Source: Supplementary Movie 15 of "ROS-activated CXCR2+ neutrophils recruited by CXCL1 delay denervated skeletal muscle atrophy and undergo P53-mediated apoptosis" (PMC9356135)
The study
The authors cut the sciatic nerve of one hind leg in adult male mice, so that the calf (gastrocnemius) muscle loses its nerve supply without being injured directly. They then follow neutrophils, blood vessels and muscle wasting over the next two weeks.

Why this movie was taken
It is one of a series examining the muscle's blood vessels at set times from 0 h to 14 days after nerve cutting. This one is labelled Den-7d, 7 days after denervation. The exposed gastrocnemius of a living mouse under isoflurane is imaged by spinning-disk confocal microscopy. Green is FITC-albumin, a fluorescent protein tracer injected into the bloodstream after denervation to assess vessel openness and permeability. It is a single panel, with no other marker shown. The mice appear to be wild-type C57BL/6, though the strain is not stated for this movie. The frame interval is not given, and the blue arrow is not explained. Scale bar 10 µm.

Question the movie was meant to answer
Where is the tracer in the muscle 7 days after the nerve was cut, and how does it behave over time inside and outside the vessels?

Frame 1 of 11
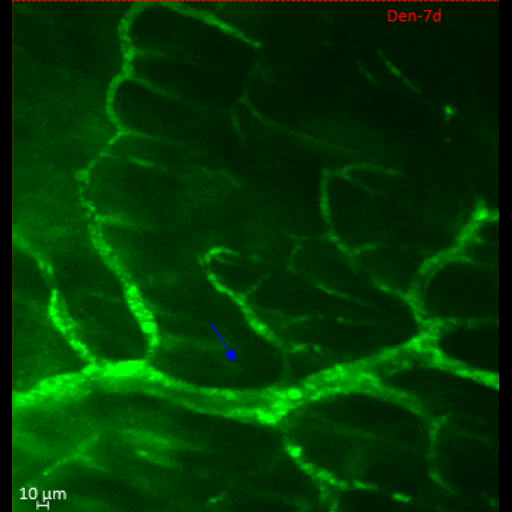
The calf muscle is supplied by a branching vascular tree, in which larger microvessels feed or drain fine capillaries running between the muscle fibres. Endothelium normally keeps most albumin in the plasma, and the protein's osmotic pull helps hold water in the vessels. FITC-albumin therefore marks plasma-filled lumens, and tracer building up between fibres would report leakage. Cutting the sciatic nerve silences the fibres and removes the sympathetic supply to the vessels without wounding the muscle, so the movie asks whether this vascular bed is still open and tight a week later.

At this moment the tracer lies mainly within vessels. It fills a trunk roughly 25 µm wide, probably a venule, along with its side branches and some thin capillaries, so plasma has reached all of these. Red cells exclude the tracer and probably cause much of the mottling, while the brighter margins of the trunk suggest a cell-rich core flanked by plasma, or albumin held at the wall. The brightest patches could be pooled plasma or tracer taken up by cells. Capillary signal is faint and broken, from focus, uneven perfusion or blood cells filling the narrow lumen. The fibres beside the arrow stay dark, but haze near the trunk's brighter end could be leaked albumin or out-of-focus vessels; one frame cannot decide, nor show flow.

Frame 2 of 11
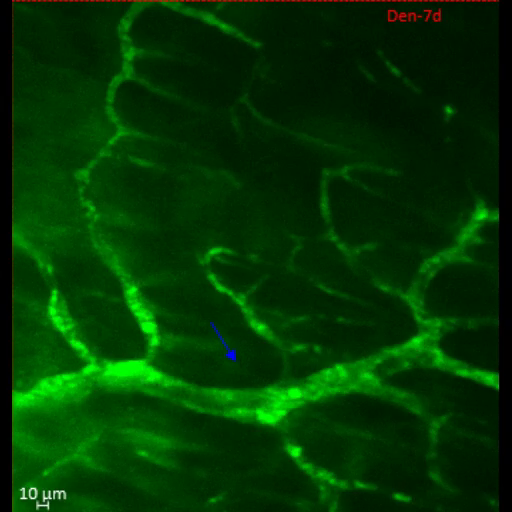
Blood appears to be moving or rearranging in parts of this bed while other parts hold still. In the trunk, the sharp division between cell-rich core and plasma-rich margins has blurred beside the arrow, as if the red-cell column has shifted and plasma now fills more of the lumen. The stretch of the long side branch just below its narrowing has dimmed by roughly a fifth, and the capillary joining it there has almost vanished. Capillaries farther up the same branch change little, so the loss is local. Red cells displacing plasma at this junction would explain it, although a small local change in depth is also possible.

Closer to the trunk in that same branch, the cross-banded pattern and brightest spot stay in place, as do the bright patches on the trunk. Freely flowing plasma would not usually hold such a pattern, so these segments may contain slow or stalled blood, or tracer held by the wall or by adherent cells. The unknown frame interval prevents a speed estimate.

The fibres beside the arrow remain dark, so no new leakage is evident.

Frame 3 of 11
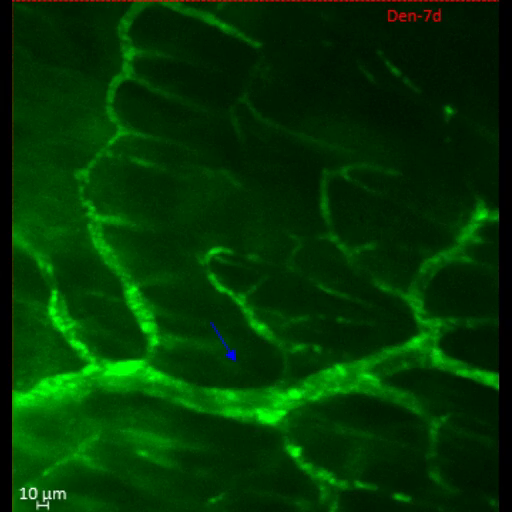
The long side branch is carrying visible tracer again just below its narrowing, and so is the capillary that joins it, so this pathway was not permanently closed. Both are at least as bright as at the start, whereas capillaries farther up the same branch have barely changed. So local a recovery fits plasma re-entering both together, as happens when red-cell-rich and plasma-rich blood alternate through a small vessel. A local tilt of the tissue is still possible, but a general return to focus is unlikely. Closer to the trunk, the same branch has lost some tracer between its bright bands, as if its blood has also shifted a little.

In the trunk beside the arrow, the tracer texture has changed again while the vessel's outline stays put, which fits blood cells and plasma still shifting inside the lumen. The brightest trunk patches and the main bands of the side branch persist, so slow blood or retained tracer remains likely there. The fibres beside the arrow stay dark, with no sign of a spreading leak.

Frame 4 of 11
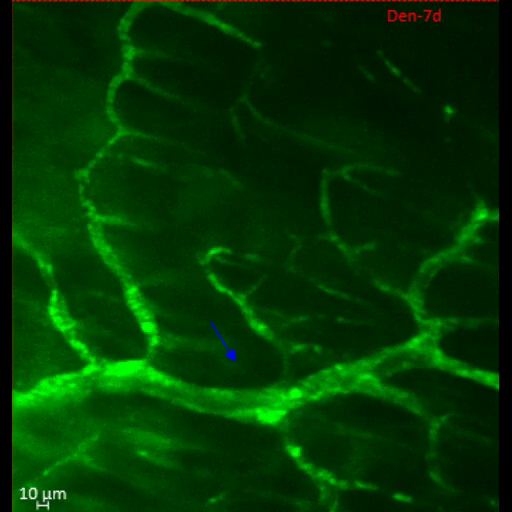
Blood is still rearranging in the trunk, and it is also creeping through a capillary at the far tip of the arrow-side branch. A tracer-free gap there, about 10 µm long, has shifted several micrometres toward the branch since frame 1: the bright column on its branch side has shortened and the small patch beyond has lengthened. The branch itself stays still, so tissue drift does not explain it. The gap could be a short train of red cells or an unlabelled leukocyte that fills the lumen.

Beside the arrow, the small bright clump in the trunk has given way to smoother streaks along the vessel's axis, and a bright patch at the upper margin farther along has weakened. Streaks like these fit plasma-rich and cell-rich layers sliding past each other, as streams often do in venules after branches join.

The two brightest deposits have not moved. The wedge lies at the mouth of the lower branch and the rounded spot close to where a thin capillary meets the trunk, so a steady plasma inflow could look just as fixed as retained tracer. The banded side branch keeps its pattern, and the fibres by the arrow are no brighter.

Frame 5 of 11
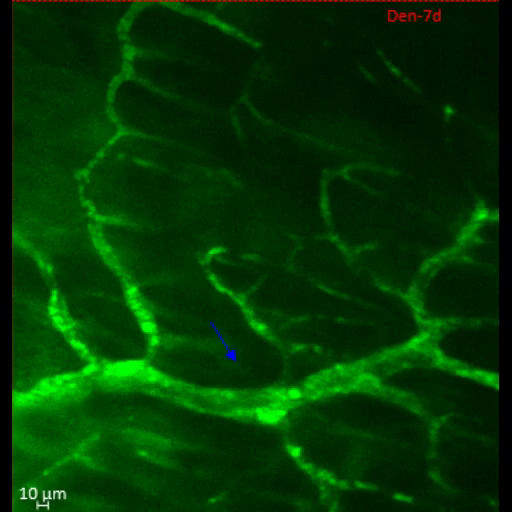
Blood is still moving through the trunk. Between the rounded spot and the next large branch, the patchwork of cell-rich and plasma-rich zones has given way to a more even tracer fill, and the lengthwise streaks beside the arrow have been redrawn. The vessel's outline has not changed, so this is most likely turnover of the blood inside it rather than a change in diameter.

The capillary at the far tip of the arrow-side branch keeps creeping. Its bright column has retreated about another 4 µm toward the branch while tracer beyond the gap has lengthened behind it. On the long side branch, a dot of tracer has strengthened in a capillary stub near its junction. Plasma therefore still moves in these capillaries, but only a few micrometres between frames.

The rounded spot keeps its place and size, roughly 10 µm, so it could be an adherent leukocyte or a perivascular macrophage that has taken up albumin; no cell marker tests this. The wedge has brightened slightly and continues into streaks along the trunk, which suits pooled or inflowing plasma as well as retained tracer. Both deposits are near the recording's brightness limit, hiding small changes. The fibres by the arrow stay dark.

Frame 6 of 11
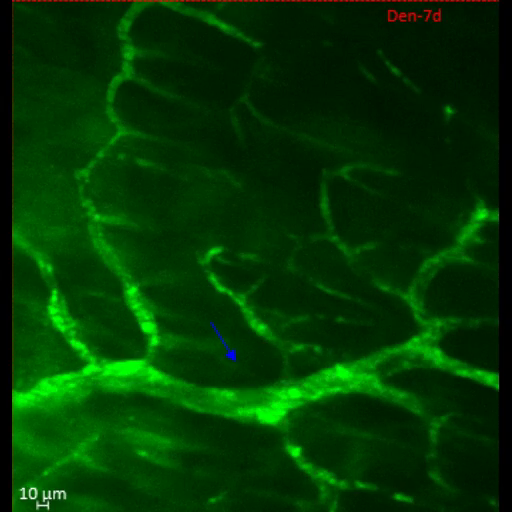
Plasma-rich blood has probably entered the trunk between the rounded spot and the next large branch. The even fill of the last frame is gone, and this stretch is about a fifth brighter and patchier, with stronger signal continuing toward the wedge. The whole field brightened only by some 2%, so a change in focus or illumination cannot account for it. The vessel's outline is steady, which argues against dilation.

A compact bright patch, about the size of a cell, stands out at the upper margin of this stretch. The same place carried a bright short streak in frames 1 to 3 and faded to a point in frames 4 and 5, so it has relit rather than newly arrived. Plasma could collect there repeatedly, perhaps where an unseen vessel joins, or an attached cell or wall deposit could come in and out of view among passing red cells.

Between the arrow-side branch and its neighbour, tracer now extends farther into a connecting capillary from the neighbour's end. The gap at the tip of the arrow-side branch has moved on again in the same direction. The rounded spot holds its place, and the fibres beside the arrow stay dark, so the added tracer appears to remain within the vessel.

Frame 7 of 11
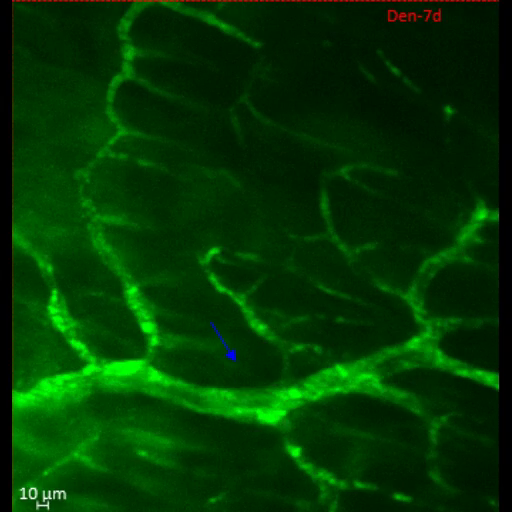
Plasma continues to be redistributed in the trunk. The extra tracer between the rounded spot and the next large branch has faded, while the lumen beside the arrow is fuller and streaked lengthwise. Plasma-rich blood may have passed from one stretch to the other, but with an unknown frame interval this could equally be two unrelated patterns, so it does not establish flow direction.

The compact patch at the upper margin has narrowed into a bright oblique streak, much as it looked in frames 1 and 3. A structure or inflow fixed at that site therefore seems likelier than one pocket of plasma passing by.

The capillaries show direction more clearly. On the long side branch, a stub that held a lone dot now carries a chain of tracer back to its junction, and the gap beyond the chain has moved several micrometres away from the branch since the early frames. Between the arrow-side branch and its neighbour, tracer is entering the connecting capillary from the neighbour while the middle of that capillary fades, as if a tracer-poor column is being pushed along. A focus change would not shift boundaries steadily along vessels. The fibres by the arrow stay dark, giving no sign of new leakage.

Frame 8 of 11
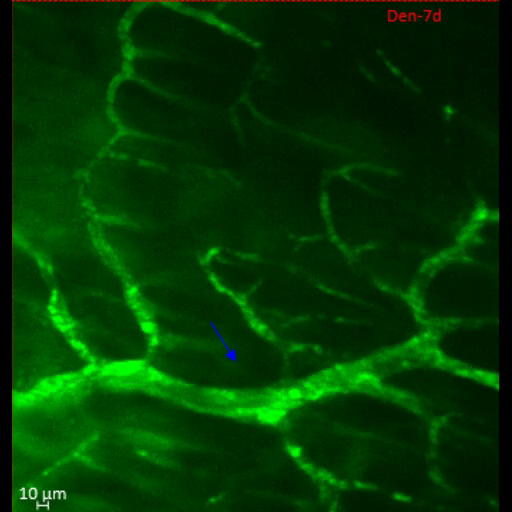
Blood is still turning over in the trunk, and tracer keeps advancing through small capillaries while the larger side branches look almost static. In the capillary between the arrow-side branch and its neighbour, tracer from the neighbour has turned the bend that it approached in the last frame, and the stretch ahead has gone dark. That order suggests red cells, or another tracer-excluding cell, moving toward the arrow-side branch with plasma behind.

Beside the arrow, the trunk's lengthwise streaks have partly given way to a short bright patch in one half of the lumen, with a darker, probably red-cell-rich band beside it. Farther along, the fill between the rounded spot and the next large branch is more even, and tracer is bright at that branch's mouth, perhaps as plasma passes the junction. The upper-margin streak has faded to a small remnant.

The rounded spot and wedge persist, as does the banding in the arrow-side branch. Its blood is therefore probably slow or stalled even though the trunk stays open. Sampling is frequent enough to follow the capillary gaps, but may miss fast flow elsewhere. The fibres by the arrow remain dark, so no new albumin leakage is visible there.

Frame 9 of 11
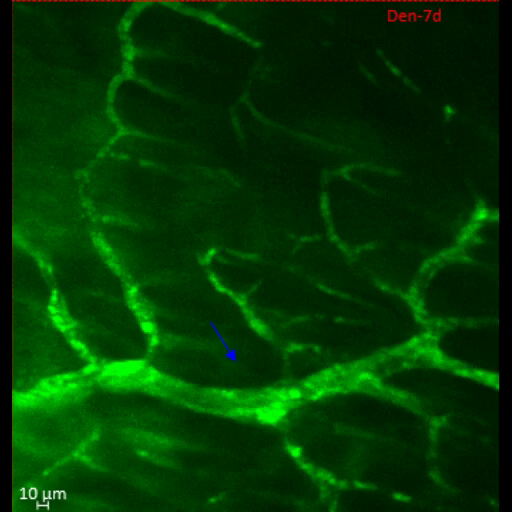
The trunk remains open and its contents keep mixing. Beside the arrow, the streaks of plasma-rich and red-cell-rich blood have been redrawn, and the bright patch has shrunk to a small remnant, as a passing plasma pocket would.

Where the long side branch narrows above its banded segment, some tracer has dropped out, while the stretch just below has brightened. The capillary joining there has lost tracer at its mouth but keeps a spot farther out. Capillaries higher on the branch are no fainter. Opposite changes over so short a distance fit red cells and plasma redistributing at this junction, as in frame 2, better than a shift in depth; lasting closure is unlikely.

On the arrow-side branch, the stub leading into the connecting capillary has shortened, so a tracer-free stretch now reaches closer to that branch, while tracer follows farther from the neighbour. The lower banding and brightest spot of the long branch still hold, consistent with slow or stalled blood, or retained tracer.

The rounded spot and wedge in the trunk also persist. The fibres beside the arrow stay dark, so albumin shows no new leakage there, though slow seepage could escape so short a recording.

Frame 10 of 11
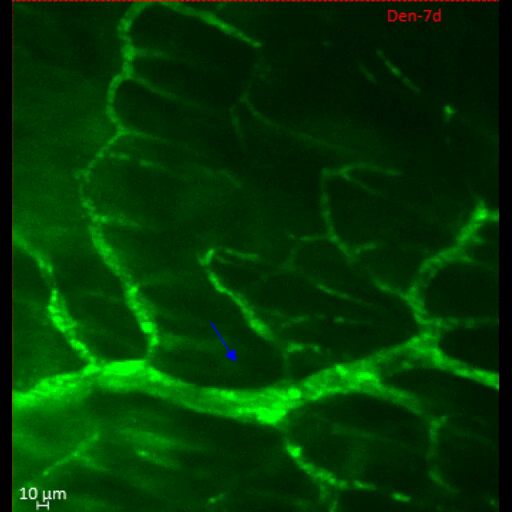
Blood cells and plasma have advanced through the capillary between the arrow-side branch and its neighbour. Tracer now fills the middle of this link, which looked empty a moment ago, while the stub where it meets the arrow-side branch has gone dark. The tracer-free gap has therefore reached the arrow-side branch, with plasma following from the neighbour. This continues the order of the last few frames, so it fits a moving column of blood cells much better than a focus shift. The missing link was not a lost capillary.

In the trunk, the fill before the next large branch has broken into two bright patches, one at that branch's mouth and a cell-sized one at the upper margin. The margin site has now brightened repeatedly, in frames 1 to 3, 6 to 7 and here, which favours something fixed in place: plasma collecting or entering there, or an attached cell that brightens intermittently.

The long side branch has regained tracer where it narrows, again arguing against lasting closure. Tracer beside the arrow in the trunk is the fullest so far, without any change in width. The rounded spot and wedge persist, and the fibres by the arrow show no new leakage.

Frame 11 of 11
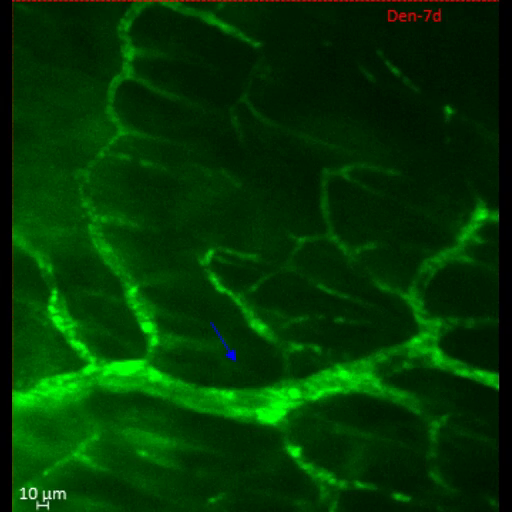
Plasma has now filled a nearly continuous capillary route between the arrow-side branch and its neighbour. The stub that was dark in the last frame carries tracer again, as expected if the blood cells filling it have passed on into the arrow-side branch. Followed frame by frame, tracer advanced from the neighbour toward the arrow-side branch, so blood moved in that direction during this recording. The tracer-free gap at the tip of the arrow-side branch has also crept toward that branch, its edge by about 17 µm in total, while the one on the long side branch moved about 10 µm away from its junction.

In the trunk, the patch at the next large branch's mouth has dispersed, as passing plasma would. The cell-sized patch at the upper margin stays close to its place but is rounder, so an attached cell is still possible. The rounded spot and wedge persist to the end.

Over the recording, the trunk stayed open and albumin remained mostly within vessels. The fibres beside the arrow never brightened, and the haze near the trunk's brighter end shows no steady rise, though it could still include earlier leakage.

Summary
Skeletal muscle exchanges nutrients and waste through capillaries that run between its fibres and connect to larger microvessels. Endothelium normally keeps most albumin in plasma, so FITC-albumin outlines plasma-filled lumens, while red cells exclude it. The frame interval is unknown, so times are frame numbers.

Seven days after denervation, a trunk about 25 µm wide, probably a venule, stayed open with a steady outline. Blood inside it kept rearranging: a cell-rich core with plasma-rich margins in frame 1 gave way to streaks by frame 4, and plasma probably brightened the stretch before the next large branch in frame 6. Several side branches largely kept a banded pattern, suggesting slow or stalled blood, or retained tracer. In three capillaries, tracer-free gaps moved steadily along the lumen, mostly a few micrometres per frame. One reached the arrow-side branch in frame 10, and plasma behind it completed a link from the neighbouring branch by frame 11. The long side branch dimmed near its narrowing in frames 2 and 9 and recovered each time; these changes were local, so red cells displacing plasma is the likelier cause. The fibres beside the arrow stayed dark.

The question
The movie answers this partly. Tracer lies mainly inside vessels in all 11 frames. It shifts within the trunk, clearest on comparing frames 1, 4, 6 and 10, and creeps through capillaries, clearest in the link between the arrow-side branch and its neighbour from frame 6 to frame 11. Outside the vessels, signal in the fibres beside the arrow and in the haze near the trunk's brighter end varies by only about 5% or less with no steady rise, so no new leakage is visible. The haze could be earlier leakage or out-of-focus vessels. Without the injection time, frame interval or a comparable uninjured field, the movie cannot show whether permeability or flow is altered, or whether denervation caused it.

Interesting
1. A rounded spot about 10 µm across and a wedge at the lower branch mouth persist in the trunk while blood around them rearranges. Retained tracer is plausible for the spot; a leukocyte or perivascular macrophage holding albumin is only possible. The wedge brightens over the movie, so pooled or inflowing plasma is as likely there, and both are near the brightness limit. A third site, at the trunk's upper margin, relights repeatedly (frames 1–3, 6–7, 10–11). Test with Ly6G, CD206 and endothelial labels, plus a tracer washout.

2. Capillary gaps creep in order from frame to frame: one edge moves about 17 µm toward the arrow-side branch and another gap about 10 µm away from the long branch. This is directly seen; what fills the gaps is not. Red-cell trains are likely, but a leukocyte filling the lumen is possible: in infected mouse skin, neutrophils crawl inside capillaries and impair their perfusion (PMC4192594). In resting rat muscle about 85% of capillaries flow continuously, with red cells near 240 µm/s (PMC8087980), so a known frame interval would show whether this creep is abnormal. Test with labelled red cells, Ly6G, timed frames and a sham-operated muscle.

3. The capillary link between the arrow-side branch and its neighbour looks broken in frame 9 and nearly continuous in frame 11, after tracer advanced along it from the neighbour. A segment without tracer can therefore be an open capillary filled with blood cells, and counting tracer-filled segments in one frame could overstate capillary loss. Confidence is fairly high because the boundary moved in order. Test with an endothelial label that marks empty and filled capillaries alike.

